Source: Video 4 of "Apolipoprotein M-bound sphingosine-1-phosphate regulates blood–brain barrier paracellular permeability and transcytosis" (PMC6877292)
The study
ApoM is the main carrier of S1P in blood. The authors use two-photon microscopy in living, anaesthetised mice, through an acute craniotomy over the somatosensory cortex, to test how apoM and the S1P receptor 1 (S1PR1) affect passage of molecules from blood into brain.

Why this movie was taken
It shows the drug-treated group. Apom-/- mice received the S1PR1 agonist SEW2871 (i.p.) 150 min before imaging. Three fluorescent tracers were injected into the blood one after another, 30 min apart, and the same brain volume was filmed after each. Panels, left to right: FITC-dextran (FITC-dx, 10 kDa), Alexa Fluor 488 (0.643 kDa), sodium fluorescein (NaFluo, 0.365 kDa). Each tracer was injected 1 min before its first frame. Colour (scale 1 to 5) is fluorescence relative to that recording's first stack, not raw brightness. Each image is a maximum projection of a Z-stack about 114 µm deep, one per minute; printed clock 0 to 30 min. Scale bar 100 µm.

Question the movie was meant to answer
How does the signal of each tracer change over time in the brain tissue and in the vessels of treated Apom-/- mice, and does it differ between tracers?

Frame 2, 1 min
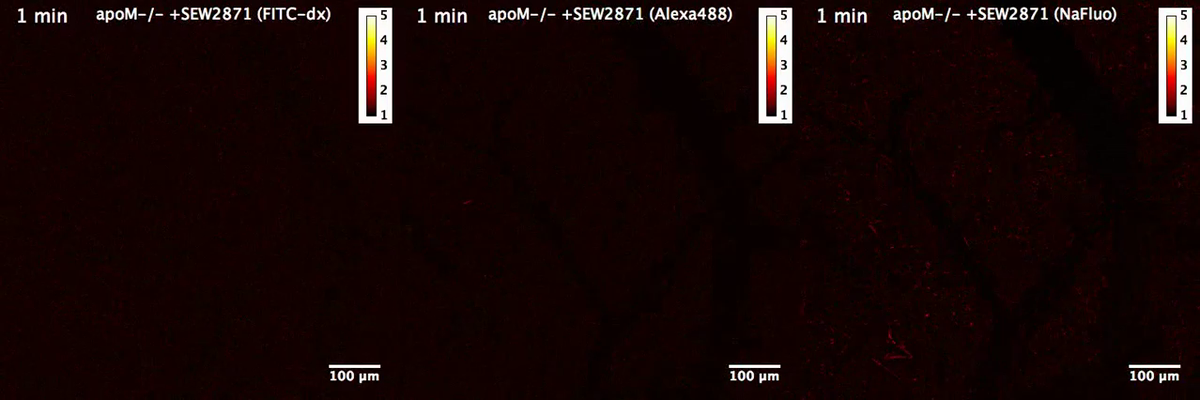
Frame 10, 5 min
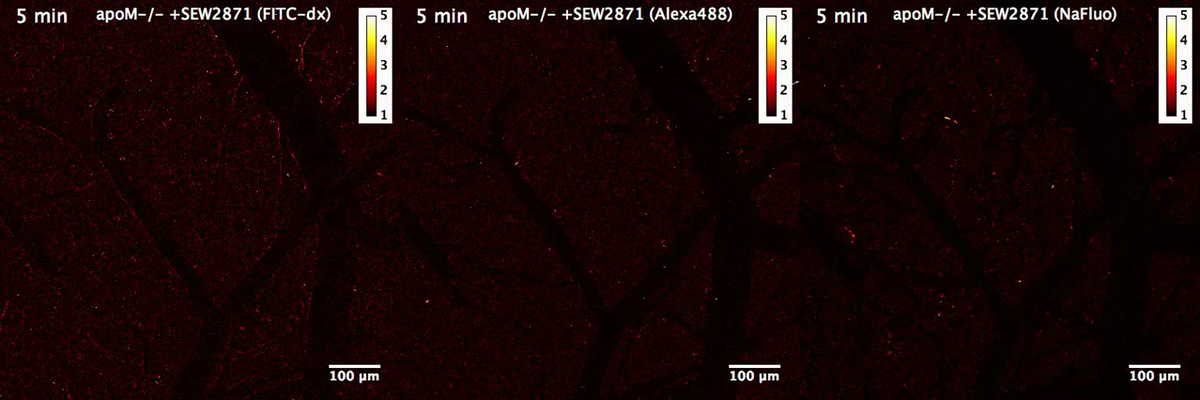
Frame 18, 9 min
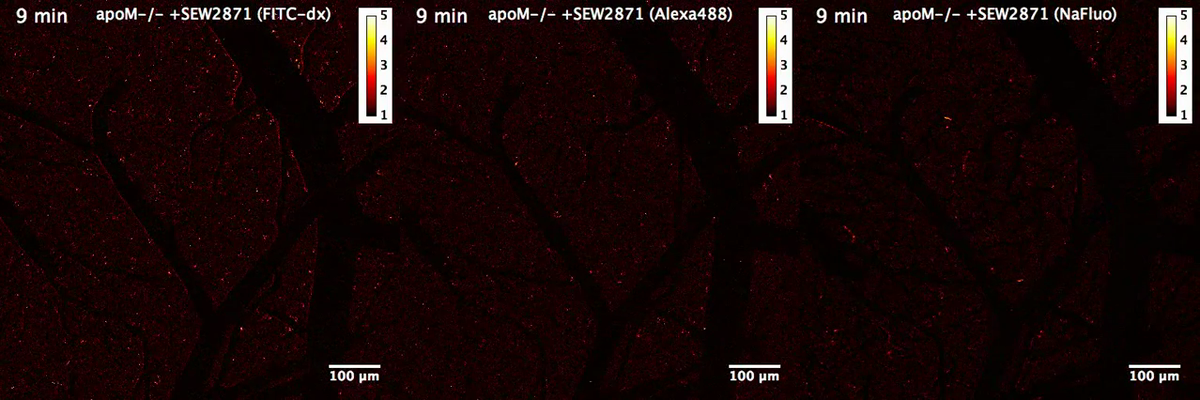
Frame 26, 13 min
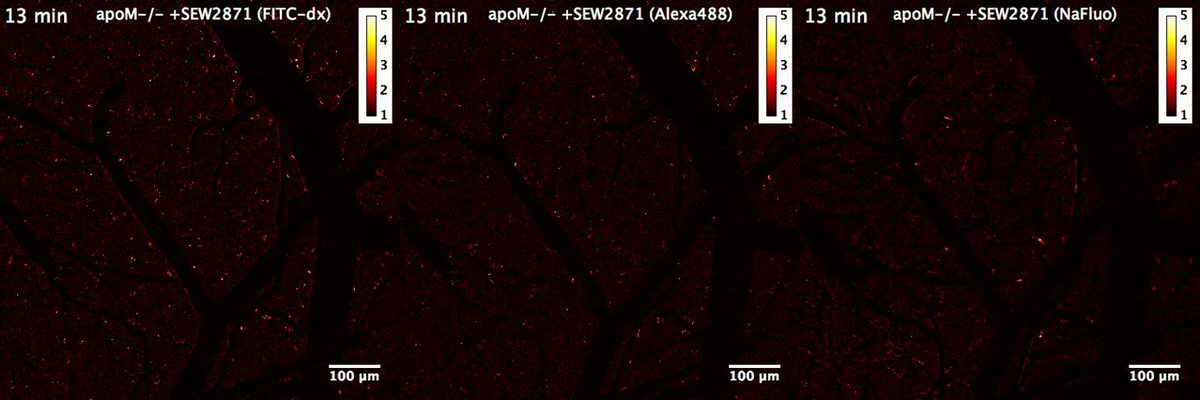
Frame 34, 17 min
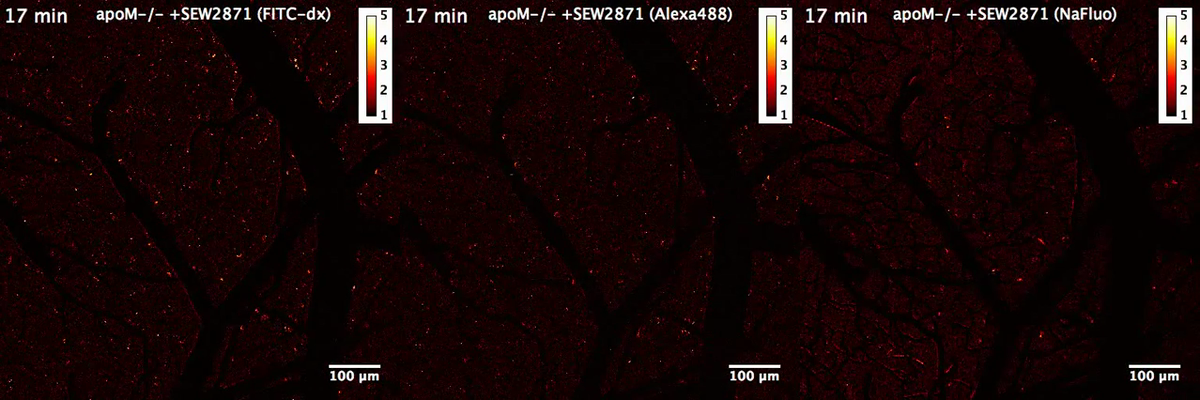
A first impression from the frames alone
NaFluo enters tissue late and at a steady rate, although its plasma driving force should be greatest at the start. Frames: large NaFluo vessels drop to or below 1 by 1 min, yet tissue begins to rise only at about 11-13 min and then climbs almost linearly to 30 min without a plateau. Established: passive leak through a constant permeability scales with plasma concentration, so uptake should be fastest early and then slow. Inference: three readings could explain the mismatch. (1) Permeability increases during the recording, from waning SEW2871, time under the craniotomy or light exposure. (2) Dye arrives from a slower pool, such as pia, dura, CSF or fluid under the window. (3) Out-of-focus plasma haze inflates the first tissue values and falls while true tissue dye rises, so early entry is hidden. The slight downward drift of dextran and Alexa tissue fits the third reading. If the third holds, onset time and slope in ratio movies do not directly measure barrier permeability.

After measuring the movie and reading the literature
Brain dye entry starts slowly; cause unsettled
The small dye sodium fluorescein builds up in brain slowly at first and faster later, the reverse of what a constant leak from falling blood dye predicts, and although fading glow from dye still in blood could hide the early leak, the one direct check on that idea came out against it.

Sodium fluorescein leaking passively from blood should enter brain fastest just after injection. In Video 4 tissue away from vessels is flat from 4 to 9 min, turns upward around 12-14 min and climbs steadily to 30 min. The rise is slower early than late in 6 of 6 NaFluo panels, but a flat start appears in only 2 of 6, both third-tracer recordings. The onset is not a fixed time: tiles range from 10 to 21 min. The paper's raw group means rise from the first minutes, slowly at first, in 3 of 3 groups. Because WT mice and NaFluo-only recordings do it too, neither waning drug nor earlier tracers can be the sole cause.

The reader offered three causes. I cannot decide between them. The decisive test, a Patlak plot from raw stacks at known depth, cannot be run. A direct substitute came out against simple haze. Dextran does not leak, so the fall of its tissue signal measures how much vessel light spills over; applied to NaFluo with published vessel brightness, it predicts 143-429 counts and no slow start.

Haze still leads, at about 45%. Tissue jumps by about 1540 counts in treated mice when NaFluo is given, and 1-2 min of leak explains at most about 360. If the whole jump follows plasma, a constant leak predicts slopes of 53, 92, 93, 86 counts/min against 45, 73, 101, 97 observed; without it, 120, 97, 80, 70. The corrected uptake rate is near level in treated and WT mice but not in untreated Apom-/-, whose jump could be all leak. NaFluo vessels may be brighter than recorded: large vessels sit mostly at the display floor at clock 0 in 3 of 6 NaFluo panels and 0 of 6 others. That suggests clipping but does not prove it.

Rising permeability, about 25%, fits the curves better in 2 of 3 groups, but needs a 2.4- to 3.5-fold rise and leaves the jump unexplained. A slow pool is possible; large-vessel proximity gives opposite signs in different panels.

The paper plots the slow start, and I found no comment on it. It corrects for earlier tracers, not for plasma signal of the current one. Separating plasma signal from leak is standard in brain MRI (PMC4692516). What is shown is a jump, a slow start and an acceleration; what causes them is inferred. Early slopes and onset times in these movies should not be read as barrier permeability. The genotype difference is large and plasma clearance similar, so the group ranking is probably unaffected, though I did not test that.

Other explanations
1. Permeability (or net uptake) rises during recording: about 25%. For: best AIC without haze in 2 of 3 groups; 20-45% upward drift even after full haze correction (treated, WT). Against: needs about 2.4- to 3.5-fold rise and leaves the jump unexplained; Apom-/- decelerates late (428 to 335 counts/min). Waning SEW2871 alone cannot explain it, since WT does the same. Craniotomy or light is untested.
2. Slow or early-filled extra pool (pia, dura, CSF, window fluid), including as source of the jump: about 15%. For: uneven filling in Video 4 (tile slopes 0.9-3.0); Video 1 WT and Apom-/- fill faster near large vessels (rho -0.50, -0.41). Against: Video 4 shows the opposite (+0.58), the other 3 of 6 no significant trend. No depth data.
3. Fluorescein efflux that saturates or fails: about 5%. Efflux exists in slices (PMC11513102); constant first-order efflux would bend uptake down. Untested.
4. Display floor and threshold: contributes to the late visible onset, cannot explain acceleration in raw counts.
5. Unresolved mixture or errors in digitised plasma/background curves: about 10%.
Diffusion from capillary to tissue is too fast (seconds; established knowledge, not measured).

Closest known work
Nearest opened: PMC4692516, brain leakage MRI. Same: tissue signal = plasma volume x plasma level + leak x integral of plasma level; drift biases leak estimates. Differs: patients, MRI. Left as new: only that two-photon NaFluo ratio movies, normalised to a stack taken after injection, show a slow start that this plasma term might explain; cause unproven.
PMC11513102 (opened): fluorescein efflux in mouse slices, warns that leak may be underestimated; no time-course delay.
PMC13471617 (opened, passages): two-photon slice capillary perfusion, tissue normalised to intravascular signal; different preparation.
PMC8607271, PMC8680575, PMC11017501: search openings only, not opened.
No paper reporting this delay was found in a limited search.

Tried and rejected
Dextran-calibrated optical haze with published vessel brightness: fails to reproduce the slow start. Constant leak with no plasma term: rms 130 against 44 counts (treated), 83 against 34 (WT), 201 against 153 (Apom-/-) for the free haze + leak fit. Plasma kinetics from movie vessels: not usable, floored display. First 2-3 clock minutes of movies: not used. Fixed onset time as a biological quantity: rejected, tiles range 10-21 min. Consistent large-vessel source: rejected, opposite signs across panels. Waning SEW2871 as the sole cause: rejected, WT shows it. Digitised values are from low-resolution group means read by eye; AIC on smoothed means is only a guide. My first version gave haze about 70% and omitted the dextran calibration and two unfavourable fit comparisons; now corrected.

